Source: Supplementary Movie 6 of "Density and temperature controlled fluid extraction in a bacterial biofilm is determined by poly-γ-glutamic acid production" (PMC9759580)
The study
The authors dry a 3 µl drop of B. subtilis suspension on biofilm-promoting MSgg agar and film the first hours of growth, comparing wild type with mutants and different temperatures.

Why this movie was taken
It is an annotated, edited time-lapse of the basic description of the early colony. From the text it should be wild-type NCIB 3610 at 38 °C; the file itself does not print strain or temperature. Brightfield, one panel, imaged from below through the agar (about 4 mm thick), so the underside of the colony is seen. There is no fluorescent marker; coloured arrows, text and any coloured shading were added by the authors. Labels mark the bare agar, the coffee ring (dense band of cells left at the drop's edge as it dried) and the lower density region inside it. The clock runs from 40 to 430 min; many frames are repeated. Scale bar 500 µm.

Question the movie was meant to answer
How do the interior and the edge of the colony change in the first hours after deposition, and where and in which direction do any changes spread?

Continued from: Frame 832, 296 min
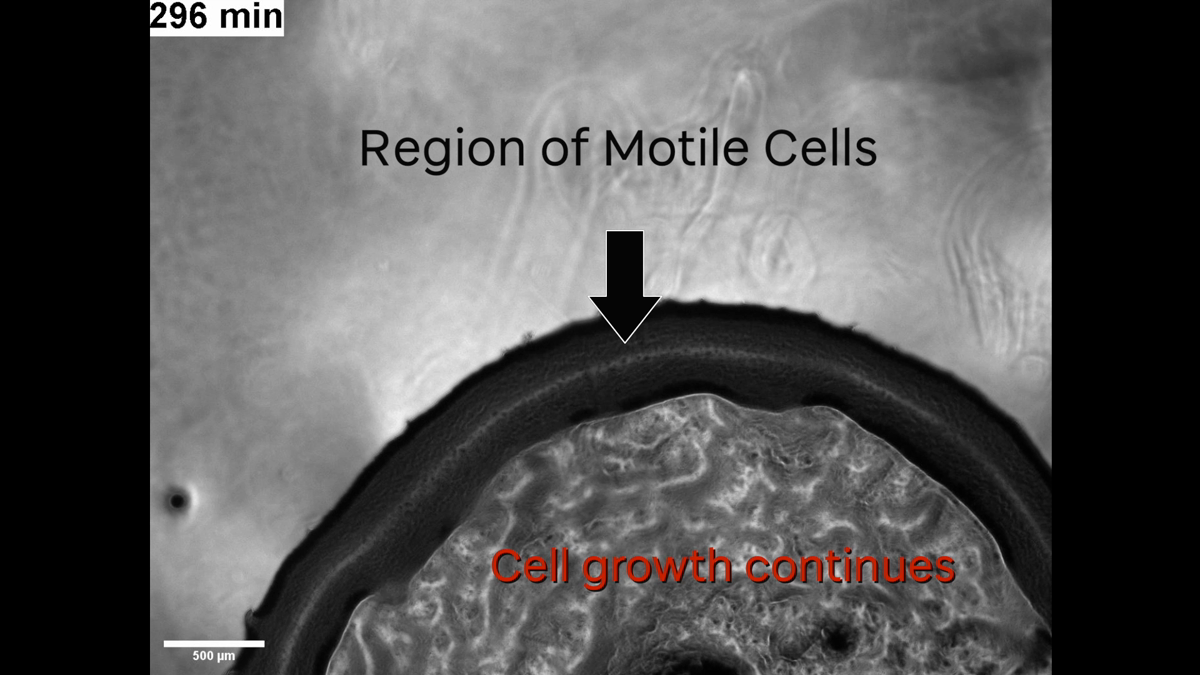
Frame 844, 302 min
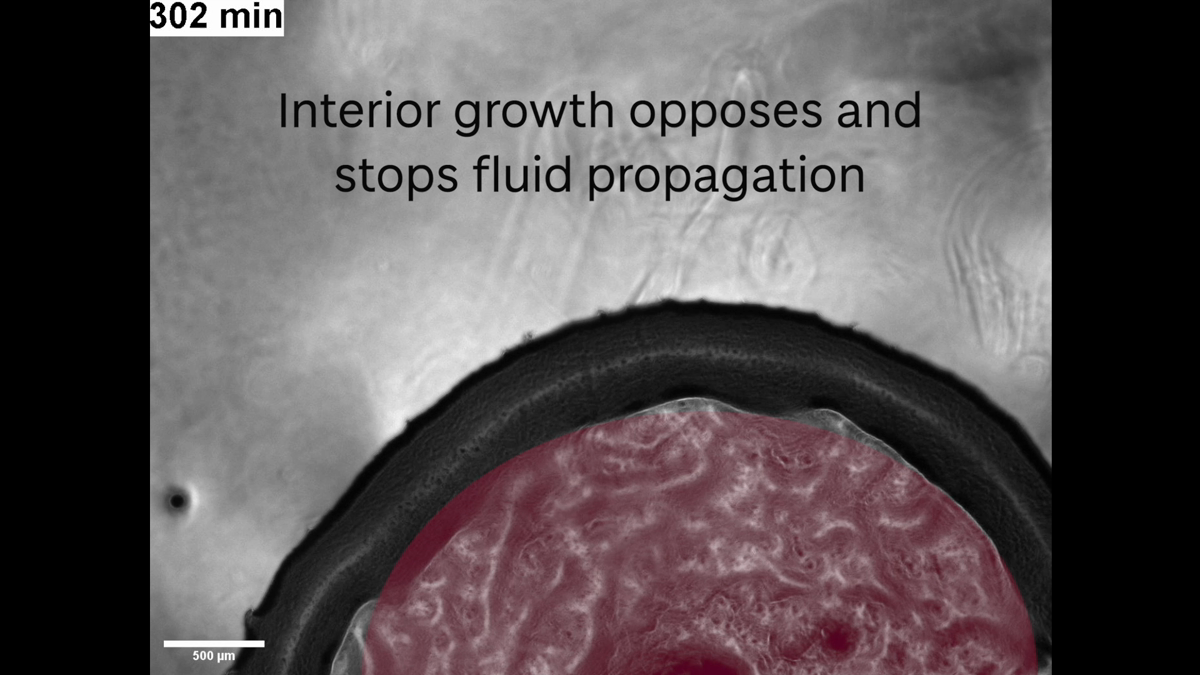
The wet ridge is still creeping inward, so any stopping of the fluid by the interior population is yet to come. Near the top of the arc the inner margin moves roughly 20 µm in 6 min, close to its earlier pace, while the outer edge stays put. Along the flank where the boundary had blurred, more of the interior darkens and loses its texture. Small dark specks line the ridge's crest more distinctly, perhaps cell clumps or dimples in the surface, but their identity is unclear.

The authors' shading marks the interior schematically; it is not a reporter, and it misses the true margin in places. Their claim is plausible: dividing interior cells could thicken the layer and make matrix and osmolytes that hold water, reducing the height or pressure difference that drives fluid inward. The front should then slow while the ridge stays bulky and the interior thickens. A ridge that thins as it stalls would instead suggest its fluid supply is running out.

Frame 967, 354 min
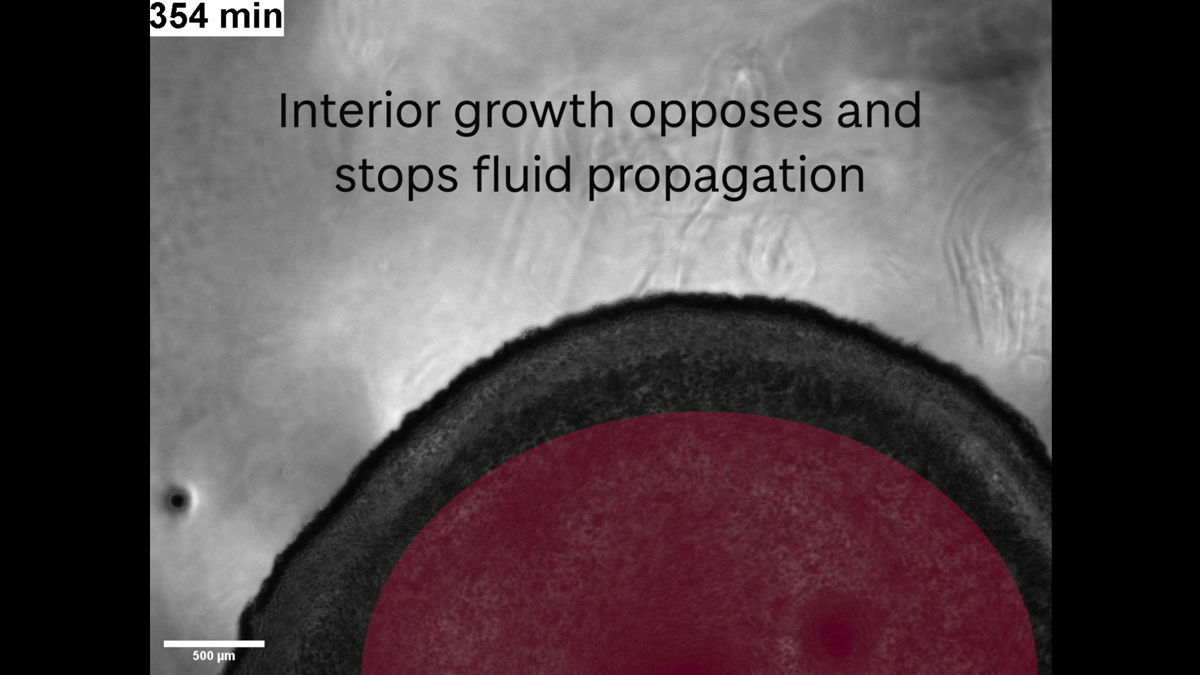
The colony is losing the distinction between wet ridge and interior, probably because the interior population has thickened, or been wetted, until its surface nearly matches the ridge. The unannotated copy of this recording shows what the shading covers. Near the top of the arc the ridge's margin keeps moving at about 3 µm/min until about 312 min, with no stall, while on one flank it runs at about half that pace. The whole interior then darkens together, its pale bands fading largely in place, and the margin blurs away between about 315 and 330 min.

Rearrangement still respects a boundary. Within about 500 µm of the starting edge, the fine pattern is largely remade in 10 min outside the crest, and partly so deeper, whereas farther in it persists strongly once the darkening is over. Fluid and mobile cells are therefore probably confined to an outer belt, which fits the authors' opposition idea without showing that interior growth is the cause.

The bright crest disappears, as expected if the ridge flattens. Specks along it multiply into a mottled band and hold their places, so they are probably cell clusters; matrix onset is only a guess. The outer edge turns bristly and quickens to about 0.7 µm/min, twice its pace while the ridge was spreading, gaining about 35-40 µm.

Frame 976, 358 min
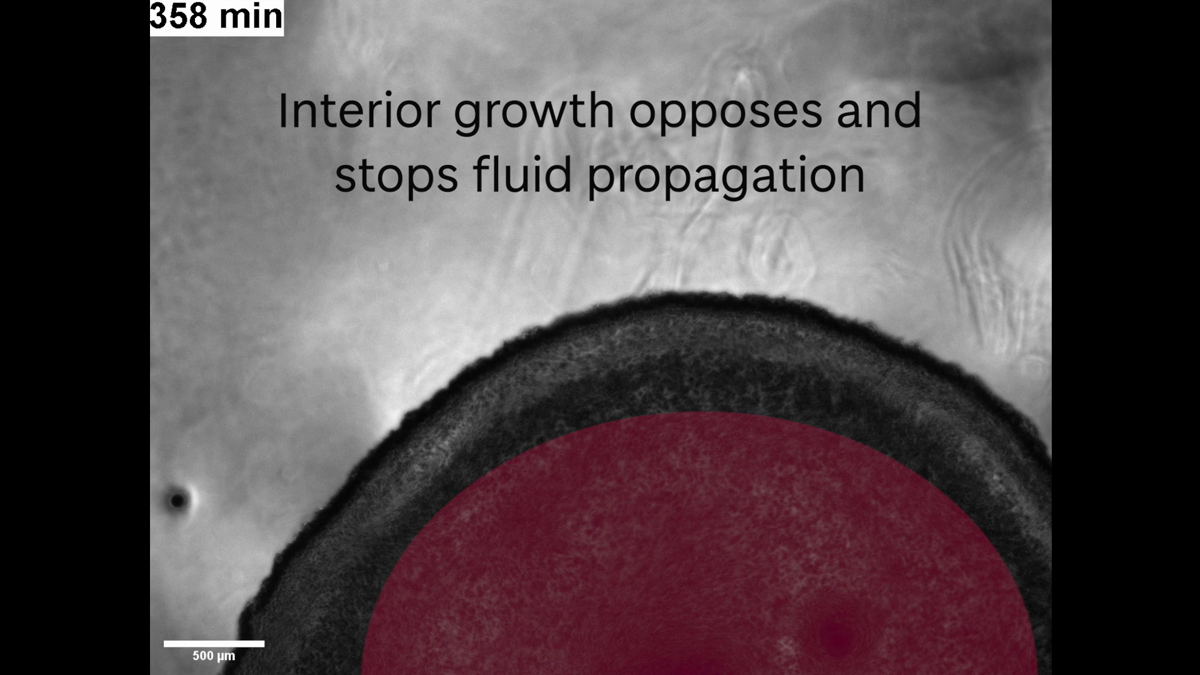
The former wet ridge keeps changing texture while the rest of the colony holds nearly still, probably because its cells are gathering into a connected mesh or its fluid film is thinning over them. Within 4 min the mottled band just inside the colony edge grows steadily paler and coarser, with pale strands separating dark patches more clearly. The darker zone inward of it also becomes more strongly netted.

Cells joining into chains and clusters could open sparser, paler gaps. Alternatively, fluid draining or being taken up by matrix could let the surface drape over cell clumps and create relief. The second reading means the specks I attributed to new clusters may partly be existing cells exposed by falling fluid. Neither matrix production nor loss of motility is shown.

The visible interior keeps its fine grain, no new inward front appears, and the bristly outer edge scarcely advances. Fluid spread therefore seems to have ended, but this short interval cannot show that interior growth stopped it.

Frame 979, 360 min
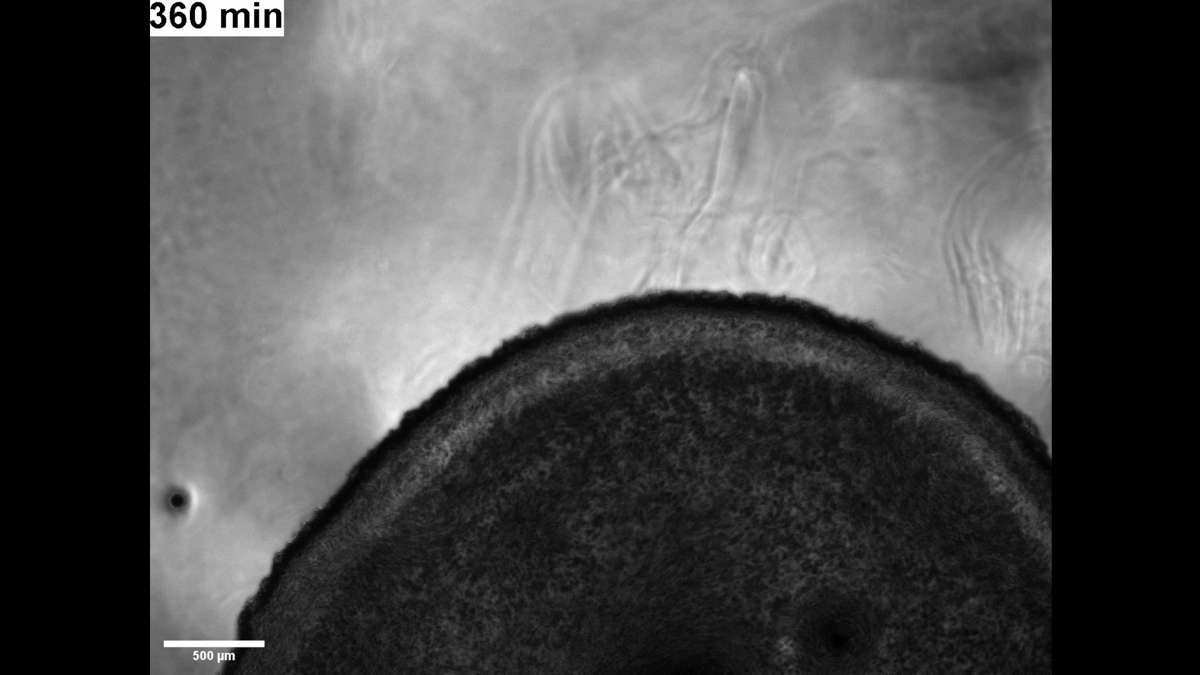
The colony now looks like one connected cell layer with a distinct outer belt, and the fluid front has left no visible margin deeper inside. With the authors' shading gone, the netted texture runs from the former ridge into the interior without a break where the shading ended. That fits the two populations having merged as the interior thickened, but it does not show where, or by what, the fluid was stopped.

Real change in this step is unusually large. The belt just inside the dark rim pales sharply, mainly along its inner side, and most of its fine pattern is rearranged, so its border with the darker interior sharpens. Meanwhile the outer edge jumps by about 5 µm and the interior dims about three times as much as in a normal 2 min step. The clock advances by 2 min, but the amount of change suits about 6 min, so part of the recording may be missing here. The belt's cells are probably still rearranging, or its fluid film thinning, rather than switching abruptly.

Fine wispy strands, locally aligned, cross both belt and interior. They could be chains or bundles of chains, which would suit a shift from swimming cells toward matrix-producing ones, but surface relief could look similar.

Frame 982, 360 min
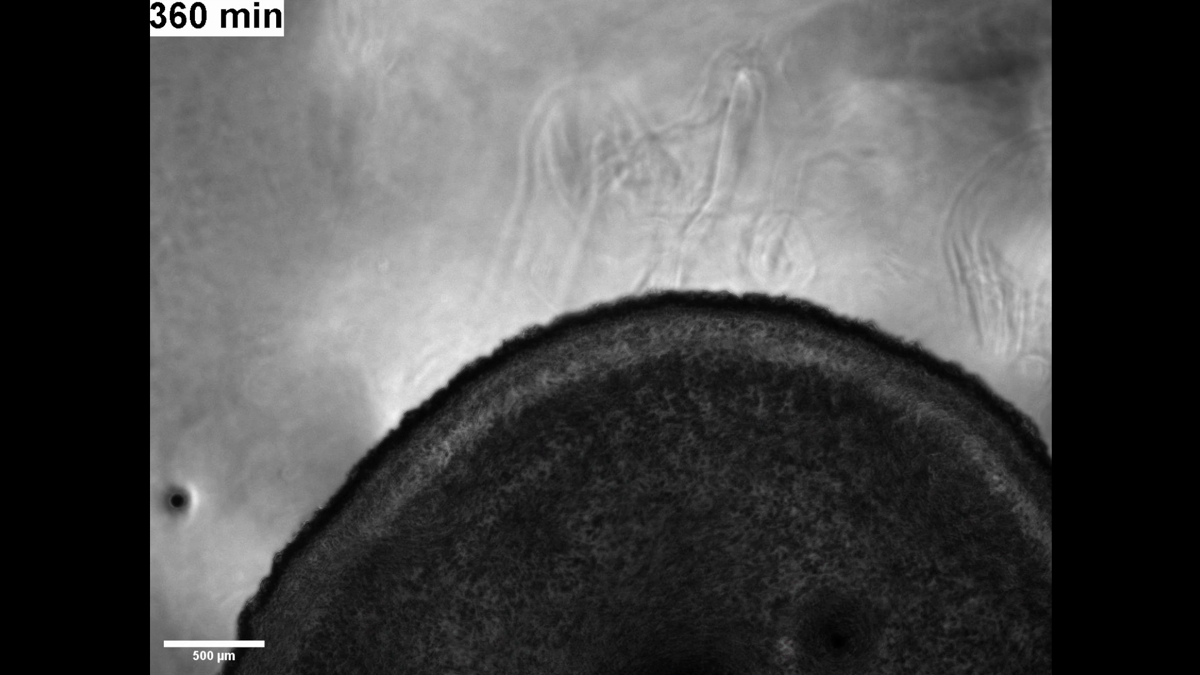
The colony has not changed, because the clock is held at 360 min: the dark rim, the paler belt inside it and the netted interior are the same in every detail. This stillness is a pause in the film, so it does not show that cells have stopped swimming, growing or taking up fluid.

The open question is what the wispy strands are, and the next moving frames could help. If they are chains bound by matrix, they should persist, lengthen and perhaps bend or bundle as their cells keep dividing while still attached to one another. If the cells are still swimming in fluid, the mesh should be reshuffled between neighbouring time points. If the strands are relief over a draining film, they should sharpen or fade in place as the fluid level changes.

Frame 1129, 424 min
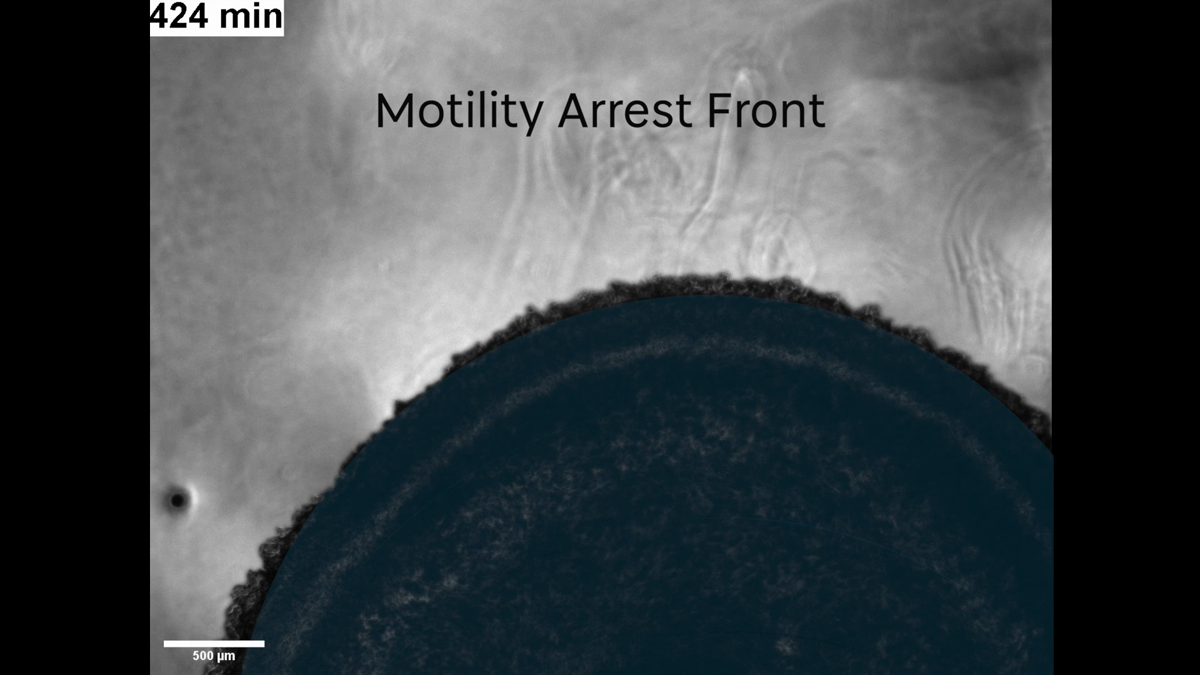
The colony is gaining a fixed texture behind a front that really does travel inward from the rim. In the unannotated copy of this recording, a smooth dark line separates a coarse, pale-flecked outer zone from finer texture inside. It starts near the belt's inner border soon after 360 min, lies about 450-520 µm inside the starting edge at 378 min, and reaches about 750 µm near the top by 426 min. It slows from more than 10 to about 5-6 µm/min, still about twice the pace of the fluid ridge. Behind it the pattern, earlier remade within tens of minutes, persists strongly.

This fits motility arrest spreading through the former fluid zone, with cells near the rim, crowded longest, forming matrix-bound chains first. In other work, EpsE made with the matrix also disables the flagellar rotor (PMC3000366). Fluid loss or oxygen shortage could stop cells too, and swimming is unresolved. The authors' stepped shading runs ahead of the line: it covers the whole visible colony when the line has crossed only about a third of the 2.1 mm radius. Deeper texture was already stable, so arrest there is not shown.

The belt narrows to a thin line and the interior dims, probably through thickening. The edge advances about 70 µm, slightly above 1 µm/min, as a lobed fringe, probably chains growing outward from the coffee ring as in other work (PMC9486643).

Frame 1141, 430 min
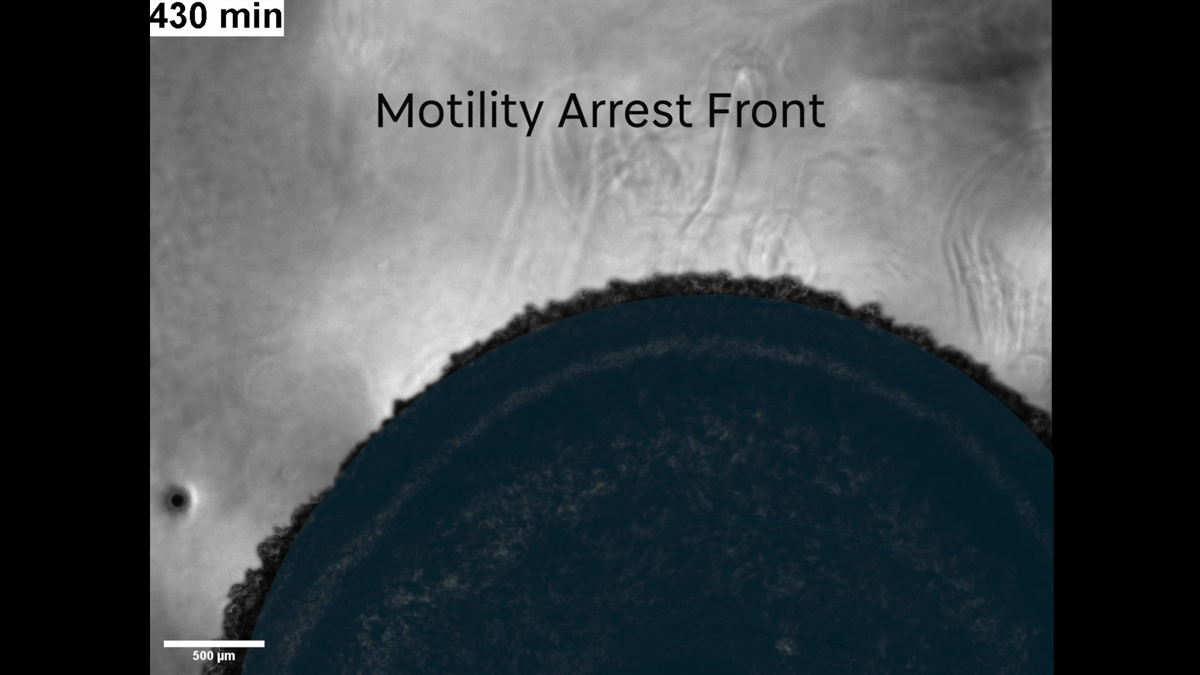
The colony's outer zone now looks largely fixed in place, and the colony is probably still thickening. Over these 6 min the interior's pale flecks keep much of their arrangement while slowly dimming, and the thin pale line inside the rim stays put but grows fainter. Freely swimming cells should reshuffle such a pattern, so persistence in the former fluid zone fits arrested cells, although clumps could hold still while individual cells move unseen. Persistence deeper in says less, because that texture was already stable before any front approached. Dimming in place suggests that dividing cells are filling the thin spots and letting less light through; matrix build-up could add to this. Under the authors' shading, which covers the colony, the faint border between coarse and fine texture lies only about 750-800 µm inside the starting edge, so the later change has not been seen to reach the centre.

The outer fringe keeps its lobes and advances by about 7 µm (just over 1 µm/min), consistent with growing chains pushing outward. Across the movie, then, growth was widespread, wetting spread inward from the coffee ring, and the later textural change also ran inward. Its link to motility loss remains the authors' interpretation, since neither swimming nor matrix was resolved.

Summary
The drying drop left *B. subtilis* cells as a dense coffee ring around a sparser, clumpy interior (40 min). Both populations probably grew: the ring thickened, and interior gaps closed piecemeal until a fine mesh covered the middle (about 160 min). Between 174 and 192 min the ring became a smooth ridge with a bright crest, probably because its crowded cells drew water from the agar. The ridge then widened inward at about 3 µm/min (200-312 min; slower on one flank late on) over the wettable cell layer, while outward growth slowed. Its inner boundary blurred away at about 315-330 min as the whole interior darkened, probably by thickening or wetting. From about 360 min a coarse, persistent texture spread inward behind a dark line, at first above 10 and then about 5-6 µm/min, reaching about 750 µm from the starting edge by 426 min. This fits fluid-borne, motile cells becoming fixed, perhaps as matrix-bound chains. Finally the interior dimmed in place and a lobed fringe grew outward (to 430 min). Swimming, matrix and single cells were never resolved.

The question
The movie answers it partly. It clearly shows interior filling without a travelling front (40-160 min), and a wet ridge that starts at the coffee ring and moves inward with a sharp margin (200-312 min; clearest at 260). A second, later change also runs from rim to interior (about 360-430 min). The authors' shading hides and outruns it, but the unannotated copy of the same recording shows a real front, which crosses only about a third of the radius. Between about 300 and 350 min, fine texture is remade mostly within about 500 µm of the starting edge and persists deeper in once the interior has darkened, so mobile cells were probably confined to that belt. The movie does not establish that the ridge contains swimming cells, that interior growth stopped the fluid (the margin near the top shows no stall before it blurs), or that the second change is motility arrest. The step from 358 to 360 min holds about three times the usual change, so rates across it are unsafe.

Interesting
1. Outward growth changes pace with the colony's state: about 0.2 µm/min in the first hour, 0.6-0.7 at 130-190 min, 0.3-0.4 while the fluid ridge spreads (200-300 min), 0.7 after 300 min and just over 1 after 360 min, when the fringe is lobed. Cells in fluid may push outward less well than fixed, chaining cells, yet recovery begins before the later front. The pattern is fairly sure, the cause a guess. Test: track the edge in matrix, chaining and flagellar mutants.

2. A thin pale line at 430 min lies about 120 µm inside the starting edge, near the former ridge crest and the ring's early inner margin. The deposition pattern may leave a lasting mark on colony structure, though surface optics could produce the line. Confidence is low to moderate. Test: measure height profiles and matrix-reporter expression across it, varying the starting ring density.

3. Interior clumps lost their texture ahead of the ridge (260-296 min). A thin precursor film, or a diffusing signal such as surfactin, could prepare cells for wetting; local growth is an alternative. Confidence is moderate for the pattern, low for the mechanism. Test: follow tracer beads and single cells there, and compare a surfactin mutant with and without added surfactin.

